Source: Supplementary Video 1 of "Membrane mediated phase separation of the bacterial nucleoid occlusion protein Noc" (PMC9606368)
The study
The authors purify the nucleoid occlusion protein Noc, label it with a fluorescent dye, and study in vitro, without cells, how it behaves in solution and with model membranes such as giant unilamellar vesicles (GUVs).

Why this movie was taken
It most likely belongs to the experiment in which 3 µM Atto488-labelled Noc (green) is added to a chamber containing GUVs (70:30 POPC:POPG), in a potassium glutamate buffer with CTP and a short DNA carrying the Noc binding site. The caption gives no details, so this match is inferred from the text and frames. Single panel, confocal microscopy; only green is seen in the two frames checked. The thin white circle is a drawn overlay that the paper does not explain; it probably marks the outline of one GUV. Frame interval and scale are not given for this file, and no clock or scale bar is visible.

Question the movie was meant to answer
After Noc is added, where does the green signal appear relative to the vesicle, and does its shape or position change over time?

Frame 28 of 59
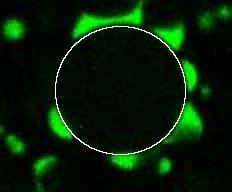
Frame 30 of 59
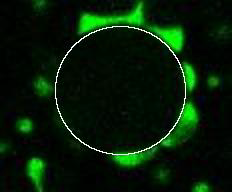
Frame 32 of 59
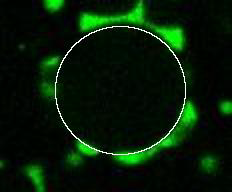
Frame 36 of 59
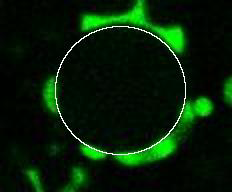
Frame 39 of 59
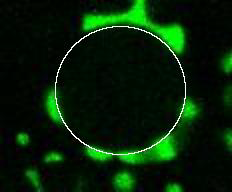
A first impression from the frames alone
Bridging condensate grows while isolated caps are lost: possible capillary-driven coarsening between membranes. Frames: about six separate masses lie along the outline at frame 28; by frame 59 there is one joined upper mass, one lower band and a faint flank cap. Over the same period the wedge enlarges (notes: about 70% more area from frame 34 to 59) and the arm, thin near frame 34, is by eye at least twice as wide. The masses that grow have concave faces; several that fade are convex. Knowledge: a concave liquid face has lower Laplace pressure, so a wetting liquid is favoured in narrow gaps. Inference: Noc may move from convex caps and free droplets into crevices between vesicles, through solution or a film too thin to see, so membrane contacts would act as sinks. The wedge's outer side becomes more rounded by frames 54-59, so this pull may be weakening, and arriving droplets or a shifting section could also explain the growth.

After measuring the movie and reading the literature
Liquid Noc bridges grow; lost caps unexplained
In one movie of one vesicle, liquid Noc protein wedged beside the vesicle, probably against unseen neighbours, grows while three isolated caps disappear from view, but the caps may have moved out of the imaged section and nothing shows that they feed the growing liquid.

The test that would decide this, volume in three dimensions with labelled membrane, cannot be run on this file. The movie shows one vesicle in one section, so the mechanism is untested.

Purified Noc condenses into droplets that wet giant vesicles. The question was whether liquid bridges, probably between touching vesicles, grow by drawing protein from isolated caps.

One upper bridge does grow. From frame 34 to 59 its wedge gains 64-86% in section area depending on threshold, and its vertical arm widens from 10 to 24 pixels. The section also shifts: arc, wedge and arm dip together at frames 43-46, and detrended wedge area follows arc brightness closely (0.92). But allowing for arc brightness leaves 298 of the 352 pixels gained, and all six matched pairs show a larger wedge later. Most of this growth is therefore probably real, against my first suspicion.

The cap half of the claim is weaker. Three flank caps disappear after frame 28. Two go within one to four frames with no appreciable gain in the upper masses (1680 to 1700 and 1730 to 1725 pixels). The third slides along the vesicle, then fades from 244 to 106 within four frames at nearly constant angular width. That suggests leaving the section, but a pinned cap that dissolves could look similar, and its height does fall modestly. During this fade the upper mass falls, then grows later. The faint cap at the end is a newcomer. The lower-right mass also grows, but after fusing with its neighbour, and its outline is notched, so it is not a clean convex counterexample.

The likeliest account is ordinary: condensate arrives, slides and fuses, and crevices keep what reaches them. Four fusions of attached masses are visible, three in the claimed interval. One droplet beside the wedge at frame 46 is gone at 47, when the wedge tip is drawn out. Against this account, only that one late arrival is seen, so most supply must come from outside the section. In Video 3, followed isolated droplets did not shrink, a weak argument against ripening because no vesicles are present.

The paper reports wetting, diffusion and fusion on vesicles, and Fig. 2B pictures Noc between crowded vesicles; bridges are not analysed. The nearest mechanism paper opened describes condensate capillary bridges between microtubules (PMC13308056). What is left as new is one measured growing Noc bridge. Vesicle contacts as sinks remain possible, at about 12%.

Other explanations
1. Capillary-driven ripening from caps to bridges, about 13%. For: concave faces persist; growth is mostly gradual and survives brightness correction; W2's thresholded area falls over frames 41-54, overlapping later bridge growth. Against: 2 of 3 cap losses have no appreciable upper gain, and during W2's main fade (41-45) the upper mass falls; E goes in one frame. In Video 3 about 8 isolated drops followed for 49 frames kept or slightly increased area (e.g. 129 to 133, 130 to 139, 160 to 179, 97 to 105 px): no ripening seen, but no vesicles, no bridges, and other traces lost isolation.
2. Constant bridge volume with a moving section, about 9%. For: correlation 0.92 and the reversible dip. Against: brightness-corrected trend keeps +298 of 352 px, and 6 of 6 matched pairs grow; the arm outline moves outward on both sides. A section shift that leaves arc brightness unchanged is not excluded.
3. Direct condensation from still-enriched solution, about 5%. Background is flat after about frame 21, but compressed 8-bit video is insensitive.
The remainder is a mixture that cannot be separated.

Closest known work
PMC9606368 (source, opened): wetting, diffusion and fusion of Noc condensates on GUVs; bridges not analysed.
PMC13308056 (opened, passages; nearest for mechanism): condensates form liquid capillary bridges that bundle microtubules. Same: a condensate bridging wetted surfaces. Differs: filaments rather than vesicles. Left as new here: only one measured example of a probable Noc bridge growing beside a GUV.
PMC8315427 (opened, passages): review of wetting and Ostwald ripening of condensates at membranes; no bridge-as-sink case in the passages read.
PMC13082584 (abstract opening only): condensates moving on topographically structured membranes.
PMC9965763 (abstract opening only): condensate droplets adhering to and remodelling vesicles.

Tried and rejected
Frame repeats: none. Saturation: wedge plateau 246-255, so area at two thresholds was used. Section change as the whole explanation of wedge growth: tested by brightness covariate and matched pairs, came out against it. Accounting for wedge growth by visible droplets: failed, only one late arrival. 'A convex SE mass grows' as a counterexample: weakened, since it grew after fusing and its outline is notched. Ripening in Videos 2 and 3: no shrinkage in intact traces, but weak evidence. Mass balance: not possible in one section. Interface curvature: not fitted; few pixels, and no membrane label.

